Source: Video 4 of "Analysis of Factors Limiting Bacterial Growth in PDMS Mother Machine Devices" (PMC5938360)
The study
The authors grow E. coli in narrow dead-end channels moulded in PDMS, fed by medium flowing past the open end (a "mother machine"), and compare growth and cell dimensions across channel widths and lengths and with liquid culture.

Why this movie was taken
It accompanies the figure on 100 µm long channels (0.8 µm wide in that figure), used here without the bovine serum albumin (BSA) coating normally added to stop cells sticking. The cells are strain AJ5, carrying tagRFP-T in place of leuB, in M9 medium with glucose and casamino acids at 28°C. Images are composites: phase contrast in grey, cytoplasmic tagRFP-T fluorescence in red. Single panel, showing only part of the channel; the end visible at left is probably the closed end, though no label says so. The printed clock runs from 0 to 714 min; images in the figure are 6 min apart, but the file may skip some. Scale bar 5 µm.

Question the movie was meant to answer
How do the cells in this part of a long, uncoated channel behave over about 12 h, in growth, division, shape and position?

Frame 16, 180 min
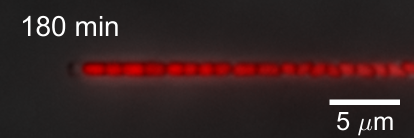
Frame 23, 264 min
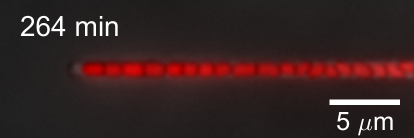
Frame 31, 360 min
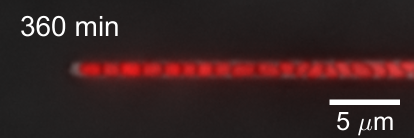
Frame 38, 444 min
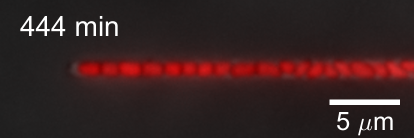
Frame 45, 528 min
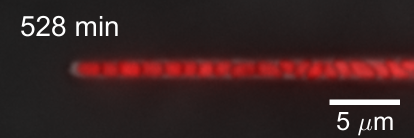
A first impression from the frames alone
One cell in the jammed outer file enlarges for about 7 h without dividing, apparently crowding its neighbours. Frames: a single slanted cell can be followed in the close-up. By eye it lengthens along the channel from roughly 1.3 µm at 156 min to about 1.8 µm at 588 min and becomes more tilted. Its inner neighbour shifts inward by a few tenths of a micrometre, and its outer neighbour becomes a thinner slanted band. No septum is visible in it. Inference: growth in the jammed file is not uniform. Some cells keep adding volume very slowly while neighbours are deformed, and this cell does not divide although it becomes larger than the short inner cells. That gives single-cell support to continued outer growth, which the notes inferred mainly from file width. Rotation or flattening of a constant-volume cell could look similar.

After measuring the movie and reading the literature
One jammed bacterium outgrows its squeezed neighbours
In one clogged channel, 1 of 16 tracked bacteria kept enlarging for about seven hours while the other 15 barely grew and none divided; why that one cell grew is not known.

When a long, uncoated channel clogs, the bacteria inside keep trying to grow but are pinned by their neighbours. The first reader picked one slanted cell that seemed to swell for seven hours. It does: 1 of 16 tracked cells, in one channel. What could not be tested comes first: depth is not visible, the raw fluorescence is not available, and the cell leaves view at release, so its true volume is unknown.

The cell lengthened from 1.29 to 1.76 µm and its outlined area grew 1.76-fold. None of the other 15 exceeded 1.11-fold in length or 1.34-fold in area. Its summed signal doubled. The deep cells exaggerate that contrast; the seven nearest outer cells rose by a median of 1.24-fold, and a small part of the gain is brightness rather than size. The result survives changes of measuring window. Rotation fails as an explanation, since tilt changed by only about five degrees. Whole-frame artefacts fail too, since the cell's share of the same-frame signal rose.

Two parts of the reading are weaker. First, failure to divide is not special: none of the 16 divided, and others were as long. Second, crowding is doubtful. During the first three hours all borders in view moved inward, including those further out, as if pushed from outside. Later, while this cell still grew, its outer border moved outward and its inner neighbour did not shorten. The outer neighbour did become thinner and steeper, so some local crowding remains possible.

The early frames suggest the cell and its inner neighbour are sisters, separated just before the jam. The sister grew only 1.21-fold in area. That is one pair, and the cause of the difference is untested.

The companion movies do not reproduce the size of the effect: 0 of 3. One cell of 14 in Video 7 is a weak outlier; Video 5's largest of 12 is not clear, and Video 6 has none of 8.

The paper already reports slow, uneven growth with tilted, misshapen cells, and Figure 5C shows this cell at one time. It plots only cells 1-6 at the closed end and attributes mass growth mainly to broadening. Supplementary Figure 5 covers the BSA channel. Other opened papers describe irregular E. coli under flattening with near-normal growth, and late division in widened cells. What is left as new is a single time course: a real exception inside a known phenomenon.

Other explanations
Rotation at constant volume (about 3%): tilt changes about 5 deg; area and signal rise x1.76 and x1.99.
Flattening in z (about 5%): would raise area without this signal; depth unseen.
Overlap or a hidden cell (about 5%): cell order is kept and neighbours' signal rises x1.23-1.25 rather than falling; not excluded in z.
Brighter rather than larger: signal per area rises x1.13, so a small part of the signal gain may be this; it cannot explain the length.
Whole-frame focus, bleaching or scaling: its share of the same-frame total still rises x1.72.
Merged cells or missed division (about 2%): 0 of 37 frames with an extra valley.
Tail of a broad growth distribution: compatible with real growth; with n = 1 it cannot be told from a distinct behaviour.

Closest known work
Nearest: PMC5938360 (source, opened), same movie and same phenomenon. Left as new: a time course for one cell in the tilted region, x1.36 in length where the paper describes almost zero elongation in the cells it plotted, and its contrast with 15 tracked neighbours.
PMC4471898 (opened in passages): E. coli under a PDMS layer become irregular; growth and division stay near normal, unlike here.
PMC7576201 (opened in passages): wide E. coli in microchannels divide later at constant biomass growth; no jamming.
PMC11809470, PMC13170230 (abstracts only, not opened): growth slowed by pressure or narrow channels in yeast and S. aureus.

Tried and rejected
Plain watershed merged slanted neighbours; replaced by valleys plus seams. Red-only masks unstable. The slanted cell beyond 388 px has no central outer valley after about frame 28, so it is not counted and may also be growing. The target leaves view at release, so it could not be re-measured as a relaxed rod. Tracking lost cells in Video 6 (6 of 14) and Video 7 (2 of 16). An abrupt brightness step in Video 7 near frame 27 was not pursued. My first draft gave crowding 0.6 and called the Video 5 cells a weak repeat; the timing and z tests lowered both. Videos 1-3 not opened: short or narrow channels.

